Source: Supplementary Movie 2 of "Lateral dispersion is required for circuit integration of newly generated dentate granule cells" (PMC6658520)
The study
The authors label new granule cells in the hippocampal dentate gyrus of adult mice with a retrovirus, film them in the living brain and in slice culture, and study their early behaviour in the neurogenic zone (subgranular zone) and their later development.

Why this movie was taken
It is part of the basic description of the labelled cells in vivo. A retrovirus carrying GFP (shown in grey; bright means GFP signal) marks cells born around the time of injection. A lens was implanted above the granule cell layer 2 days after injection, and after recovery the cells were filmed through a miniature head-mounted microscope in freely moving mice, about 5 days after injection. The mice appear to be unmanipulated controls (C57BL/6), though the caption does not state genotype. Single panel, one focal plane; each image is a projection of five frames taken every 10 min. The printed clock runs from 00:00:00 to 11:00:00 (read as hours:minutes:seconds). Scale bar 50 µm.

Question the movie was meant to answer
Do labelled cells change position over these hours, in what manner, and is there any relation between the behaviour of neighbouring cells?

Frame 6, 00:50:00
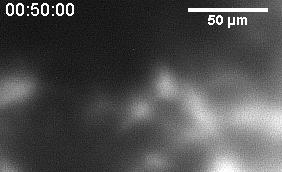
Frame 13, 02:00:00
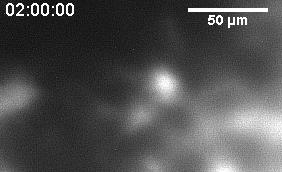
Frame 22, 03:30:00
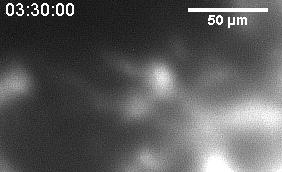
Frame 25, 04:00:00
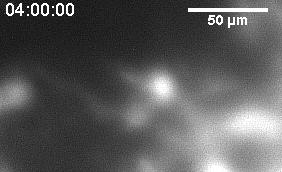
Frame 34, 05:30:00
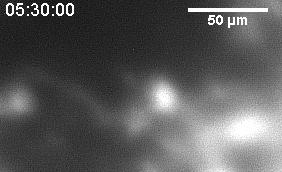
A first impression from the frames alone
One newborn cell arrives at a neighbour and stops, stays over five hours, then one of the two leaves. Frames show a soma closing the gap (frames 4-8), merging optically with a stationary soma (frame 10), staying there until about 07:00, and then the joint soma splitting so that one body moves away (frames 44-52). The earlier notes found the pair's GFP close to the sum of the two cells, which fits two overlapping cells. Stop-and-go migration is known for neuroblasts. The notable part is that arrest and release both occur at a labelled neighbour, as expected if contact (adhesion, gap junctions or local signals) gates dispersion. If the resident left and the newcomer stayed, this would be a relay or leapfrog. That is inference, because overlap hides identity and membrane contact, and it is one encounter.

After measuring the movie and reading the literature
Newborn neurons meet, wait hours, then one leaves
In one encounter in a living mouse, a young neuron moved up to another labelled neuron, the two overlapped in the image for about five and a half hours, and then one moved off past a third; one slice-culture encounter from the same paper shows the same sequence more clearly, but neither shows that touching caused the stop or the departure.

What cannot be tested here comes first: this movie has one focal plane and one colour, so it cannot show whether the cells touch, which one leaves, or whether contact causes stopping or leaving.

What is seen is one encounter. A bright young granule cell leaves a crowd at about 20 um/h and reaches a nearly stationary labelled cell; by 01:30 they form one spot. The spot keeps 24-27 um from a third, dim cell until about 07:00. A body then bulges toward the dim cell, passes its projected position and travels about 20 um in half an hour, leaving a bright cell and the dim cell behind. Drift and gain changes are too small to produce this, and the brightness step comes later.

Light measurements are mixed. The early merged spot (126 units) and the later sum of the two bodies (143) agree roughly, but the spot falls to 104 in mid-dwell. Its width does not reveal two bodies, and the fit meant to do so failed its control. Division is unlikely: two bodies had already joined, and the paper's Supplementary Fig. 1b finds only about 2% of labelled cells in cycle at this age.

Of four other movies, one repeats the sequence. In slice Movie 4 two resolved somata pair for about 4 h before one leaves. Movie 1 shows a possible joining without release, Movie 3 is no test, and in the CX43 knockout movie no cell arrives.

The contact-gating idea fares worse. The leaver slows for about 70 min with its centre 27-34 um from the nearest labelled soma measured. In Movie 1 all 10 tracks far from another spot also spend time paused, while the two near ones pause little; the sample is small and crude, but it points the other way. The paper itself finds only 3 of 14 pairs coupled at this age, or 5 of 10 within sparse clusters. Intrinsic stop-and-go remains sufficient.

The paper already presents this movie as leapfrog-like dispersion, counts it in 6 of 17 slice clusters, and shows the slice pair in Fig. 1g. The nearest outside work, in zebrafish, already describes contacts of about 95 min and paused cells restarting on contact. What is left is a waiting time of about 4-5.5 h from two encounters, and a relay idea that I rate at 10%.

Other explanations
1. The two somata overlap at different depths without touching. For: single plane, one-photon, merged spot barely wider than one soma. Against: it stops there for 5.5 h rather than passing through, and Movie 4 resolves a side-by-side pair. About 35%; compatible with two cells meeting in projection.
2. Intrinsic stop-and-go that happens to pause beside a neighbour. For: pauses away from labelled spots are common, the leaver's own slow period, and metabolic pacing of phases in the RMS (PMC7556871). Against: arrest and release coincide with a neighbour in both encounters, but encounters were chosen for that. About 50% as the cause of the pause.
3. Division of one merged cell. For: flux rises from about 104 to 135 before the split. Against: two bodies had already joined at frames 9-10, and the paper's Supplementary Fig. 1b shows only about 2% of GFP+ cells MCM+ and about 98% Prox1+ at 5 dpi. About 3%.
4. D is the leaver, or D and the traveller swap. For: their paths overlap in frames 45-50. Against: D's site keeps flux 41 against 47 before. About 10%.
5. Tissue or focus shift. Against: D and the far object do not jump with the event. Under 3%.

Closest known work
Nearest: PMC6658520 (opened; source paper): the same movie, reported as leapfrog-like. What is left is a dwell time from two encounters (about 5.5 h in vivo, about 4 h in slice).
Nearest outside: PMC2766073 (opened; zebrafish cerebellar granule cells): alternating movement and rest, pair contacts averaging 95.3 min, 36.8 min without Cadherin-2, and paused cells that resume on contact with migrating ones. Differs: embryo, other cell type, shorter contacts; release on contact is already described there.
PMC7556871 (opened): RMS stationary phases paced by ATP/ADP and autophagy. PMC12140228 (opened): model of neuroblast collectives, not dentate. PMC3179506 (opened): dentate progenitor division, relevant only to the division rival.

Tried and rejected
Two-body fits to measure separation: failed their control. Naming the leaver by flux: suggestive only, and light is not conserved in mid-dwell. Drift before departure: shared with D. Brightness after frame 56: offset/focus step. Movie 4 kymograph: line missed the leaver, replaced by frame views. Pause against neighbour distance: 12 tracks in Movie 1, only 2 near a neighbour, greedy linking, threshold may admit noise spots; it went against contact-gating but is too small to settle it. Movie 1 and Movie 5 searched by eye in filtered montages of every 2nd and every 5th frame, so short encounters could be missed.

